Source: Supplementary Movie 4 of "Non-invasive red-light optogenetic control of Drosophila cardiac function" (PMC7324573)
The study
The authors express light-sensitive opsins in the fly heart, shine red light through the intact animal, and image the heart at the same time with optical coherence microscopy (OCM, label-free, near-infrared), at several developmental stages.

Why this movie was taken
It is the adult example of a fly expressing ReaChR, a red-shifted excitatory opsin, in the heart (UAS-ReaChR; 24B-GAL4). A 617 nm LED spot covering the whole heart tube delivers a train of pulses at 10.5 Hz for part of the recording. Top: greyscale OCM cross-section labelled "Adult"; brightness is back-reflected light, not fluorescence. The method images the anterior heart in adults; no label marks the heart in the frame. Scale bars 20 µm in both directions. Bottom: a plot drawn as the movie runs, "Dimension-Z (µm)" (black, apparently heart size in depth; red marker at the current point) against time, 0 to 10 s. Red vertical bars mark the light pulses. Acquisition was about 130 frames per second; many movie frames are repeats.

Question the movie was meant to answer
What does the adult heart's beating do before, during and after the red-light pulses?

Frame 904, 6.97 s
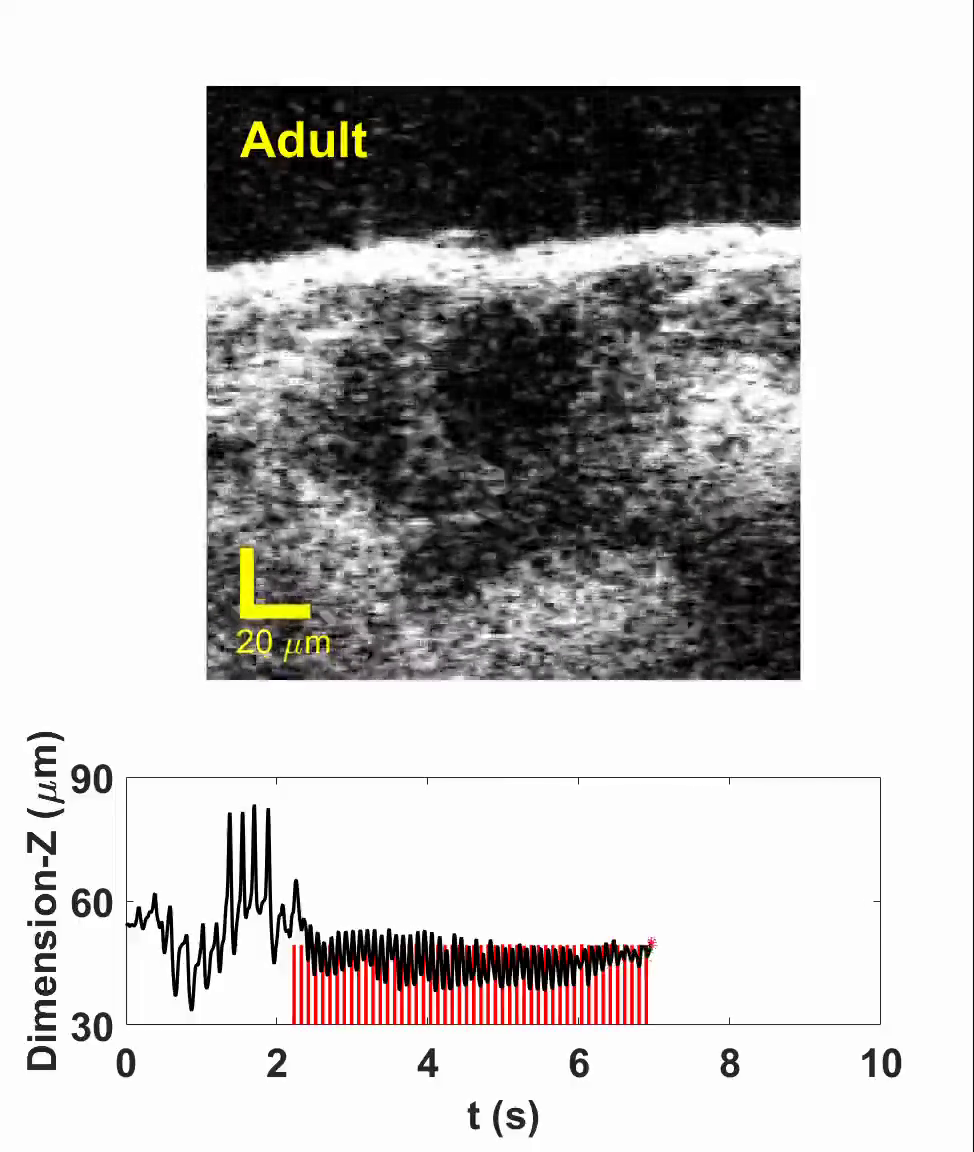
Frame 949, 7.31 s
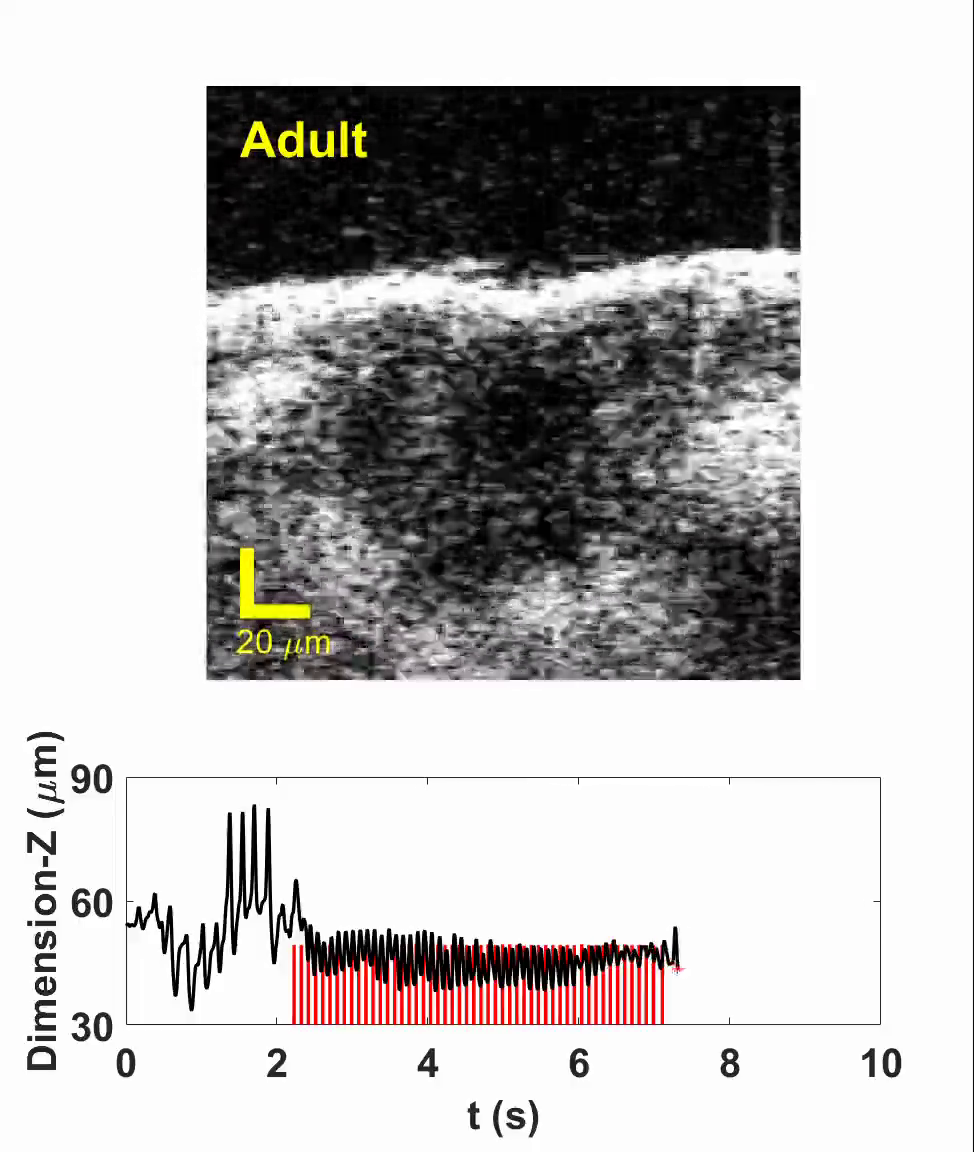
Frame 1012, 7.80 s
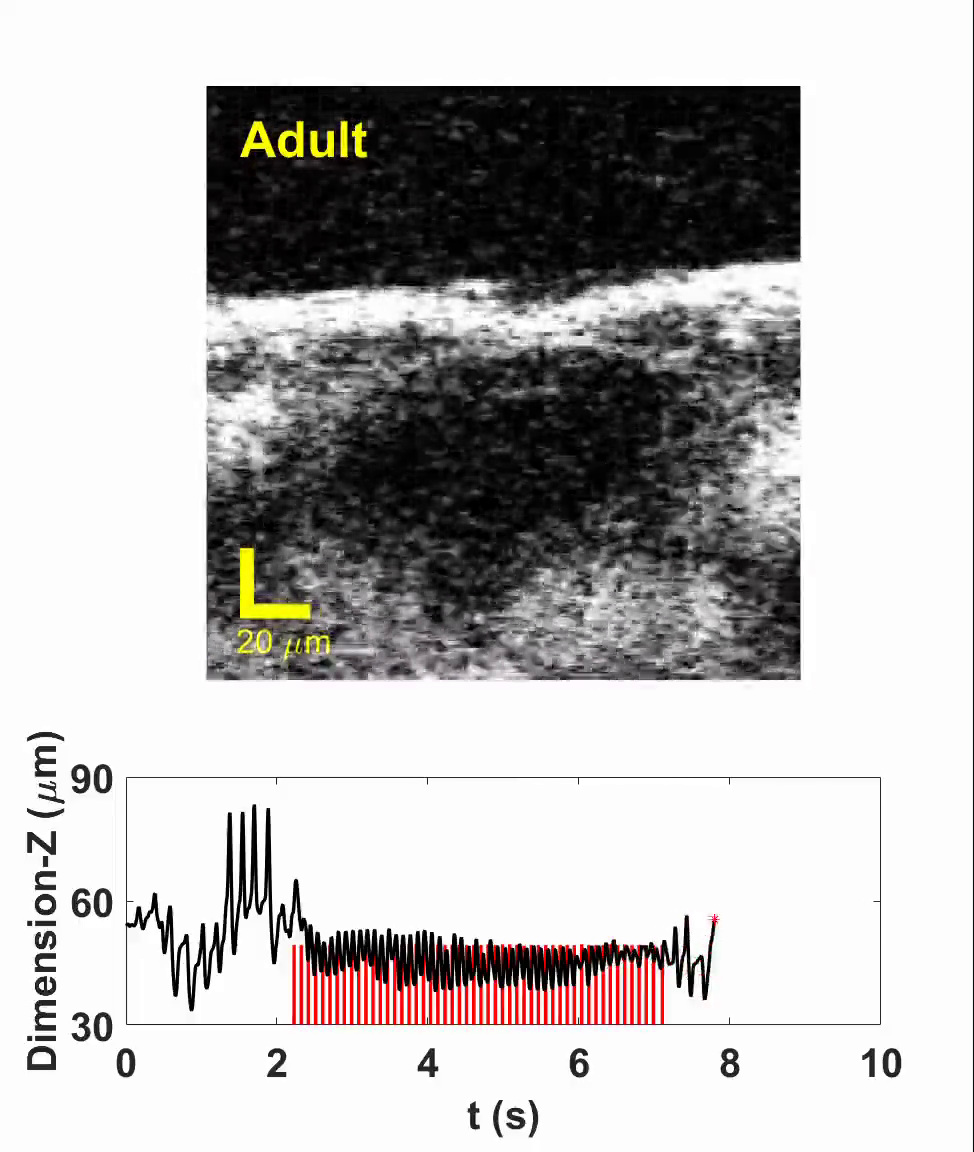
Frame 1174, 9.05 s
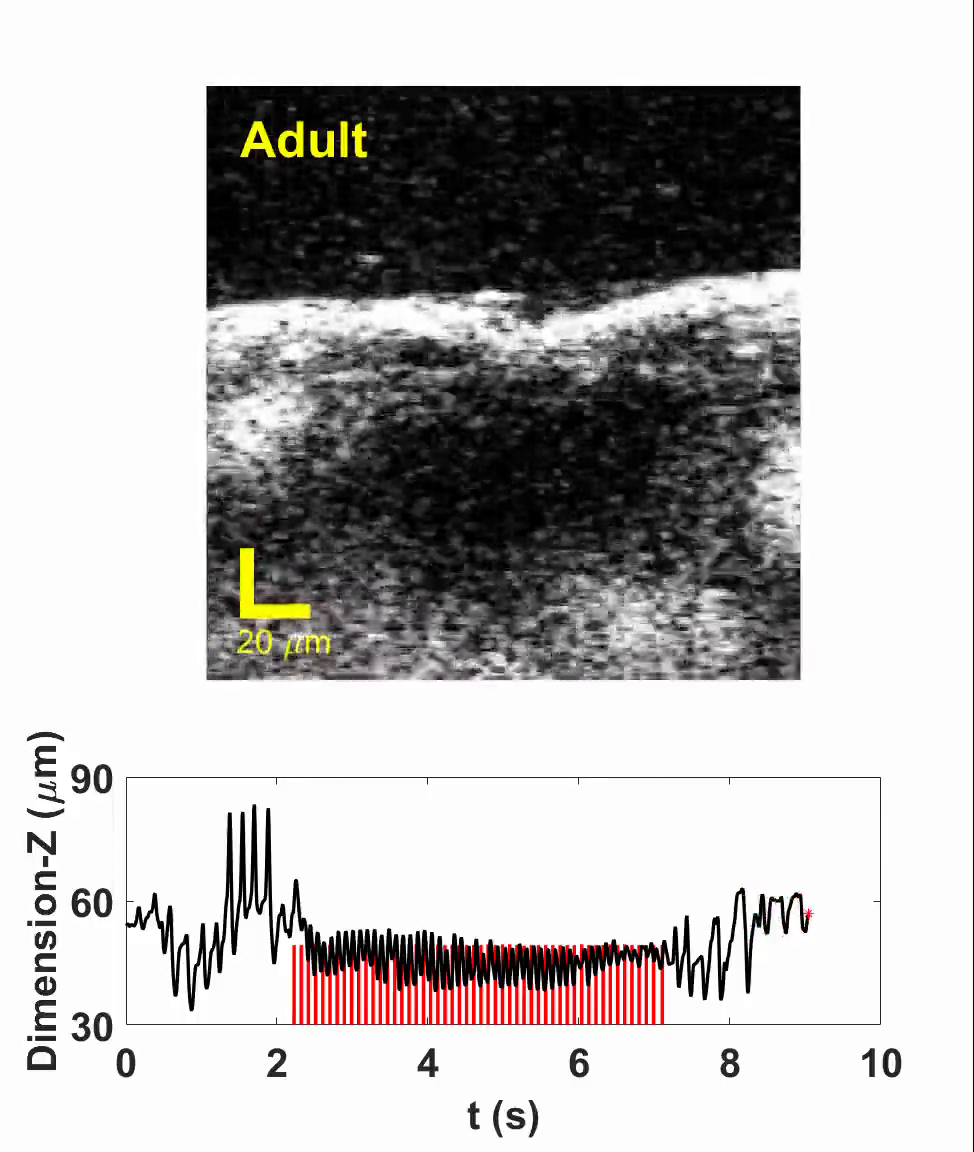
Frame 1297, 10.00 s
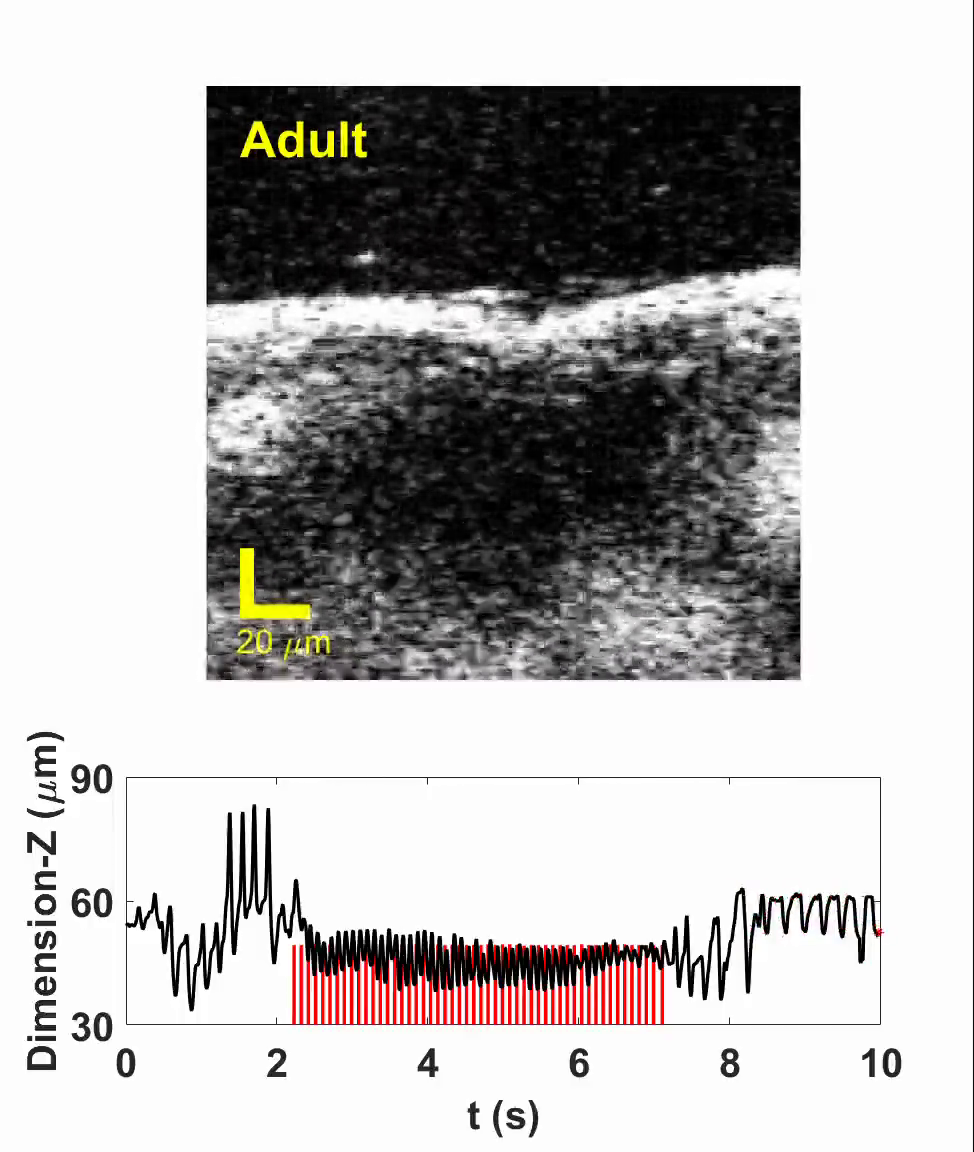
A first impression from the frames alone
Slowing after the train is delayed: beats resume at once, then a long pause and a slower steady rate follow about 1 s later. Seen: the first unpaced squeeze comes about 0.15 s after the last paced one. Intervals then lengthen to about 0.2 s, one reaches 0.35 s (7.89 to 8.24 s), and the heart settles at 0.23-0.25 s, about 4 beats per second against 5-6 just before the light. Known: fast pacing can suppress vertebrate pacemakers, with the pause normally coming at once. Inference: decaying ReaChR current may first hold the pacemaker up and hide a suppression that shows only after the channels close. Spontaneous drift, neural or hormonal input are alternatives, since the rate also drifted before the light.

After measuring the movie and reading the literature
Fly heart slows a second after light pacing
In one recording of one adult fly, the heart kept beating for just over half a second after a train of pacing flashes, paused for about a third of a second and then ran slower, but there was no repeat in an adult, three younger stages did not do it, and the cause was not tested.

What decides the cause is missing. There is one adult fly and one train; repeats, unstimulated and opsin-free adults of matched length, beat direction and current were not available. The claim I keep is narrow: in 1 of 1 adult train, the heart slowed late after pacing. It was absent in 0 of 3 other stages' favour: larva, early pupa and late pupa each returned to about their former spacing with no delayed gap.

Measured from the image, not the drawn plot, the heart beat at 4.6 Hz and sped to 5.7 Hz before light. Its rhythm followed the pulses at 10.4 Hz by spectrum. After the last pulse intervals were 148, 193, 227, then 335 ms, then a regular 4.1 Hz already recovering from 261 to 227 ms. The gap shows on both sides of the heart and in kymographs.

Several measurements weaken the story. The slow rate is only about 11% below the first second of the movie, and the last interval equals the longest before light. The right-hand region misses the first free beat. The body surface fell about 10 um by 7.4 s, changing the imaged section.

Intact adult flies are known to alternate forward and backward heartbeat epochs with occasional pauses, under nervous control. A long interval followed by a new steady rate fits such a switch. A check made for this revision found that the deep region followed the left wall by 6 ms in the 3 beats before the gap and 20 ms in the 8 after, so the order of wall motion changed. This is post hoc, below one sampling step, and the left-right lag moved the other way, so it is a hint, not proof of direction.

Stretch is next: larval hearts stop under mechanical stress, but 91% of the body drop was over by 7.7 s, before the gap began at 7.89 s. The first reader's masked pacemaker suppression fits the interval shape, yet no current was measured, and suppression is normally read on the first recovery beat.

The source text says rates reverted to rest and its caption gives 8.1 Hz, which is not the beat rate before or after light here. Fig. 2d shows another adult with uneven spacing after trains, too coarse to count; Fig. 3 gives pacing success only. Nearest known is the alternating epochs of PMC5362267; what is left as new is the timing of one change about 0.8 s after the train. Observation stands; cause cannot be told.

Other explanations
(a) Stretch or relaxation of the body at light-off, about 25%. For: surface drops about 10 um by 7.4 s; Fig. 2d adult shifts at train edges; 24B-GAL4 is active in muscle generally (background knowledge); larval hearts stop under mechanical stress through Painless (PMC2932686). Against: 91% of the drop was over by 7.7 s and unchanged at 7.892 s when the long gap began; that work is in larvae, whose 2-3.5 s pauses coincide with the contraction and are followed by faster beating.
(b) Overdrive suppression masked by fading ReaChR current (first reader), about 12%. For: 148, 193, 227, 335 ms, then 261 to 227 ms, is the shape expected. Against: 1 event, 0 of 3 other stages, no current measured, and suppression is usually read on the first recovery beat (PMC4332283, guinea pig). Tests against train length, rate and a fast-closing opsin do not exist here.
(c) Artefact, about 5%: gap is in two regions and kymographs; no consecutive kept frames are duplicates. The section did change, so sizes across light-off are unsafe.
(d) Direct light or heat, about 8%: text says wild-type hearts were unaffected; only one wild-type adult is drawn.

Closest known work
Nearest: PMC5362267 (opened), intact adult flies alternate heartbeat epochs with occasional pauses; same kind of rhythm change, no pacing. Left as new: only the timing of one such change about 0.8 s after an optogenetic train.
PMC7324573 (source, opened): same recording, reports return to rest and a pause only in another line at the larval stage.
PMC2932686 (opened by passages): larval arrest under mechanical stress; different stage and timing.
PMC4332283 (opened by passages): guinea-pig overdrive suppression on the first recovery interval.
PMC4758921 (opened by passages): larval heart with ChR2.XXL, rate under continuous light; no post-light intervals in the passages returned.
PMC12965717 (opened by passages): nerve control of retrograde and anterograde beats.
Alex et al. 2015 (recalled, blue-light pacing) was not found and not read; Wasserthal 2007 and Dulcis and Levine 2005 known only as cited.

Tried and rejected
Missed beat as cause of the gap: rejected. Trace trough at 7.99 s as a beat: rejected. 8.1 Hz as the beat rate before light: rejected, 4% of peak power. Core-region beat counting after light: dropped, misses beats. Beat width as a mode marker: not decisive; left-region widths 34-64 ms before and 40-82 ms after. Left-right lag as a mode marker: went opposite to the deep-region lag, so not used as proof. Counting beats in Fig. 2d: too coarse. ReaChR closing-time search: no usable number.

